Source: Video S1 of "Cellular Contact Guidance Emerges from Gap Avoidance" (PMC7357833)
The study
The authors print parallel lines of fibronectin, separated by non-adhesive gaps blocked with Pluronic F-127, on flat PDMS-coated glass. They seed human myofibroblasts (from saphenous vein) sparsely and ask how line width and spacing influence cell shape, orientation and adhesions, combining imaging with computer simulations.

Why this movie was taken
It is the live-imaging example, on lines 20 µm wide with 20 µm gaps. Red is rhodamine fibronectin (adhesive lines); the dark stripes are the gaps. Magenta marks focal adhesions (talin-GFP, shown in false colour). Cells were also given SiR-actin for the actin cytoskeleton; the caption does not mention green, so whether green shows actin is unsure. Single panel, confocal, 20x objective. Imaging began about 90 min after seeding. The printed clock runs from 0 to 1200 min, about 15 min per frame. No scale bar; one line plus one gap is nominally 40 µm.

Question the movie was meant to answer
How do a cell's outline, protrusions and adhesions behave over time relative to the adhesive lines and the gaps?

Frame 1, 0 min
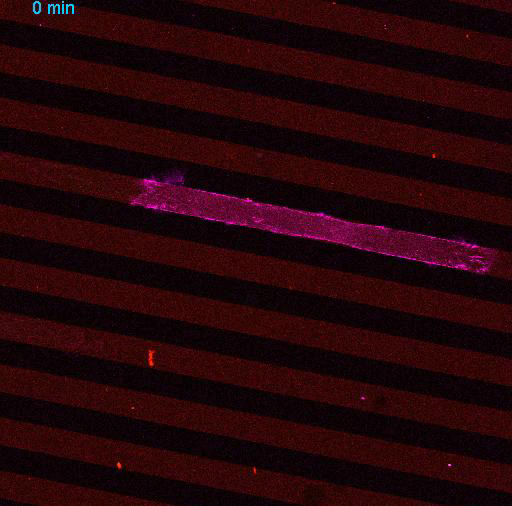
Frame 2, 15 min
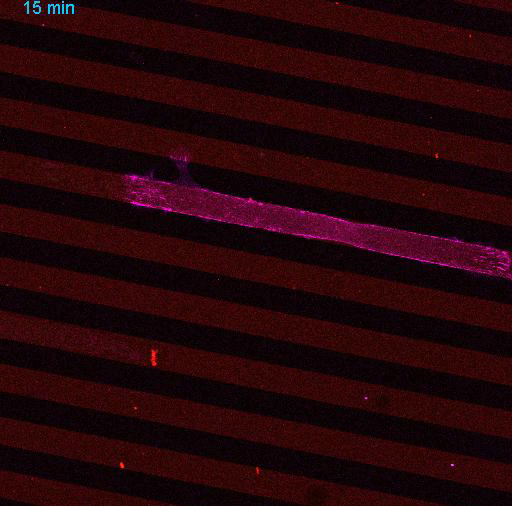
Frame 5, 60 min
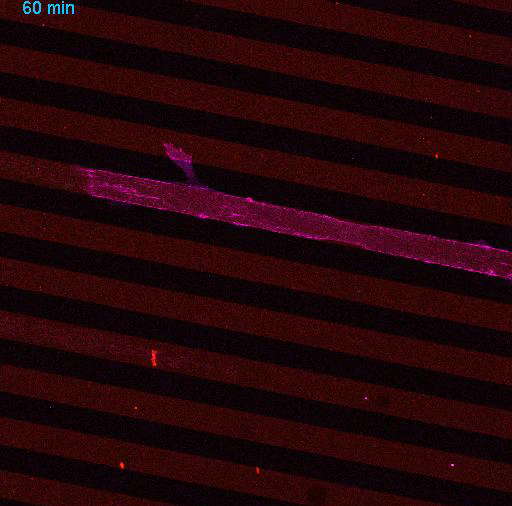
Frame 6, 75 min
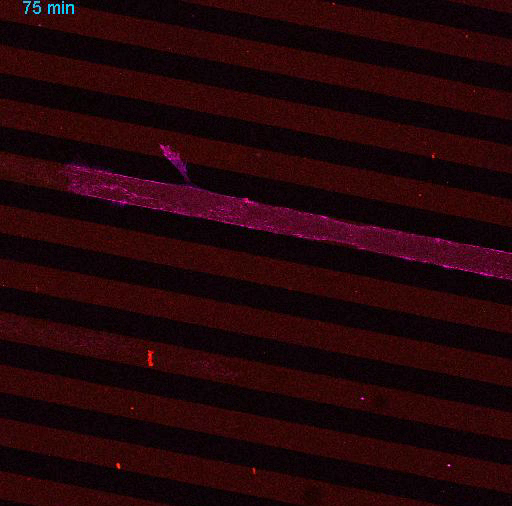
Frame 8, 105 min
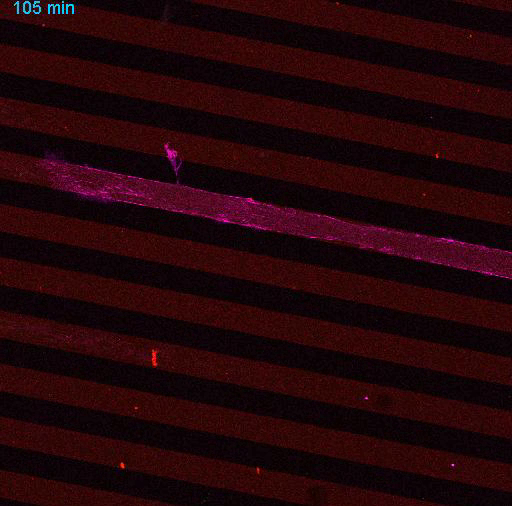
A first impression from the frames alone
One micrometre-scale fibronectin defect repeatedly coincides with adhesion and shape transitions over about 18 h. Seen: a fixed bright particle on the line border coincides with a talin-rich edge spot early on, with the straight step in talin brightness and the shoulder (about 135-330 min), with the corner that held until about 735 min, with the talin scrap left at 765 min, and with the talin spot as the daughter's front passes at 1050-1080 min. Inference: locally dense or raised fibronectin may act as a pinning point that biases where cell ends, waists and retraction steps occur, so pattern defects as well as line width could shape the outline. Coincidence and spillover of particle signal into the talin channel must be excluded.

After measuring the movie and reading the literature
Fibronectin speck gathers adhesion; shape control not shown
One bright fibronectin speck on the edge of a printed line gathered the adhesion protein talin in both of the two successive cells that lay on it (a mother and its daughter), but a test for the cell's edge lingering there came out negative.

The first reader proposed that one bright fibronectin particle on a line border marks, again and again, where a myofibroblast adheres, steps and retracts. The adhesion half holds for this particle; control of shape is not shown. The direct test of pinning came out against it: only 1 of 11 upper rear-edge positions lay within 8 px of the particle, while particle-free positions on either border held an edge for up to 4 frames. A second particle, second movie or deliberately printed dots would be needed for cause, and none is available.

The particle is real and fixed, 1-2 µm on the gap side of the border, and is the only strong red defect on this line's borders. Bare, it looks faintly blue, but green matches it, as expected from video colour compression. I measured talin as blue minus green minus the bare value.

In the mother cell, talin at the particle exceeded its flanks by more than 10 units in 34 of 49 frames. The best of about 375 distant upper-border columns reached 24, and the best lower-border column 27. It was 10 of 10 in frames 1-10 and 18 of 24 in frames 26-49, but an unremarkable 6 of 15 in frames 11-25, when brighter adhesions lay mostly to the left. With no cell on it, it was 0 of 14. When the rear peeled off, a talin scrap sat at the particle for one frame (52), although fragments appeared elsewhere too. The daughter then re-formed a spot there: excess 27 in the first three frames after its front arrived, against at most 9.8 at 67 particle-free columns. Without alignment to the front, another column was brighter at some moment. So enrichment was seen in 2 of 2 successive, related cells at 1 particle.

The other coincidences are weaker. The talin step of frames 7-15 spans the cell, is echoed on the opposite border, and owes part of its straightness to 8-pixel codec blocks. The waist's shoulder lay 28-90 µm away. The rear slowed 9-16 px short of the particle, and the daughter's full-width front passed it steadily.

I put local enrichment caused by the particle at about 75%, and a material effect on outline at 10%. Whether ligand density, a bulging border or height is responsible is untested. The source text passages, Figures 1-5 and Figure S3 do not discuss such defects. The nearest opened paper shows that micrometre ligand spots specify adhesions; what remains is an incidental example on a line border, reused after division.

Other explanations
1. Colour spillover or codec tint. FOR: bare particle is blue. AGAINST: green matches blue when bare; 0 of 14 bare frames exceed flank by 10; signal needs a cell or fresh remnant. About 5% as the whole explanation.
2. Chance on adhesion-rich borders. FOR: one particle, frames 11-25 unremarkable, paper reports adhesions on line edges. AGAINST: 34 of 49 against best 24 and 27 elsewhere; front-aligned daughter test. About 15%.
3. Bulge or height instead of ligand density. FOR: particle lies 1-3 px on the gap side. Cannot be separated here; about 35% as main mechanism, given enrichment.
4. Pinning of the outline. FOR: one scrap (frame 52), one hesitation at x=233-240. AGAINST: dwell count 1 of 11; lower edge stalls at x=260-263 without a particle; waist 28-90 µm away; daughter's full-width front passes steadily (261, 252, 244, 234, 222, 210 in frames 69-74). About 10%.
5. For step and shoulder: cell-wide adhesion zones, waist thinning and codec blocks. About 85% for those two items.

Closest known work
Nearest opened: PMC3181263 (passages). Fibroblasts on RGD-gold squares of 250 nm-2 µm; says focal complexes mature where integrin-ligand density is high, and that spot size governs maturation. Same: a micrometre ligand spot specifies an adhesion. Left as new: a single accidental spot on an otherwise continuous line border, reused by mother and daughter; an example, not a new principle.
PMC7017285 (opened, passages): FAK gathers at adhesive/non-adhesive borders; no defects.
PMC6481732 (opened, passages): aligned fibronectin lines organise adhesions and protrusions; no defects.
PMC7357833 (source, passages): same cell, no defect analysis.
PMC3585413 and PMC7614879 (abstracts only): ligand-density model; retraction fibres as memory at respreading.
No print-defect pinning paper was found, but searches covered titles and abstracts only.

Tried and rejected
Raw blue as a talin measure: rejected because codec tint adds equal green and blue on bare red particles. Automatic step finder: noisy after frame 15. First corner detector: broke on gaps; its replacement is noisy before frame 46 on the upper border, so the dwell test uses frames 46-56 (upper) and 42-56 (lower) only, one passage of one edge. Upper-border tracking of the daughter front failed in many frames; full-width tracking was used. The unaligned daughter comparison was not decisive (47 against maximum 64), so I added a front-aligned one. Frame 82 is black and excluded.

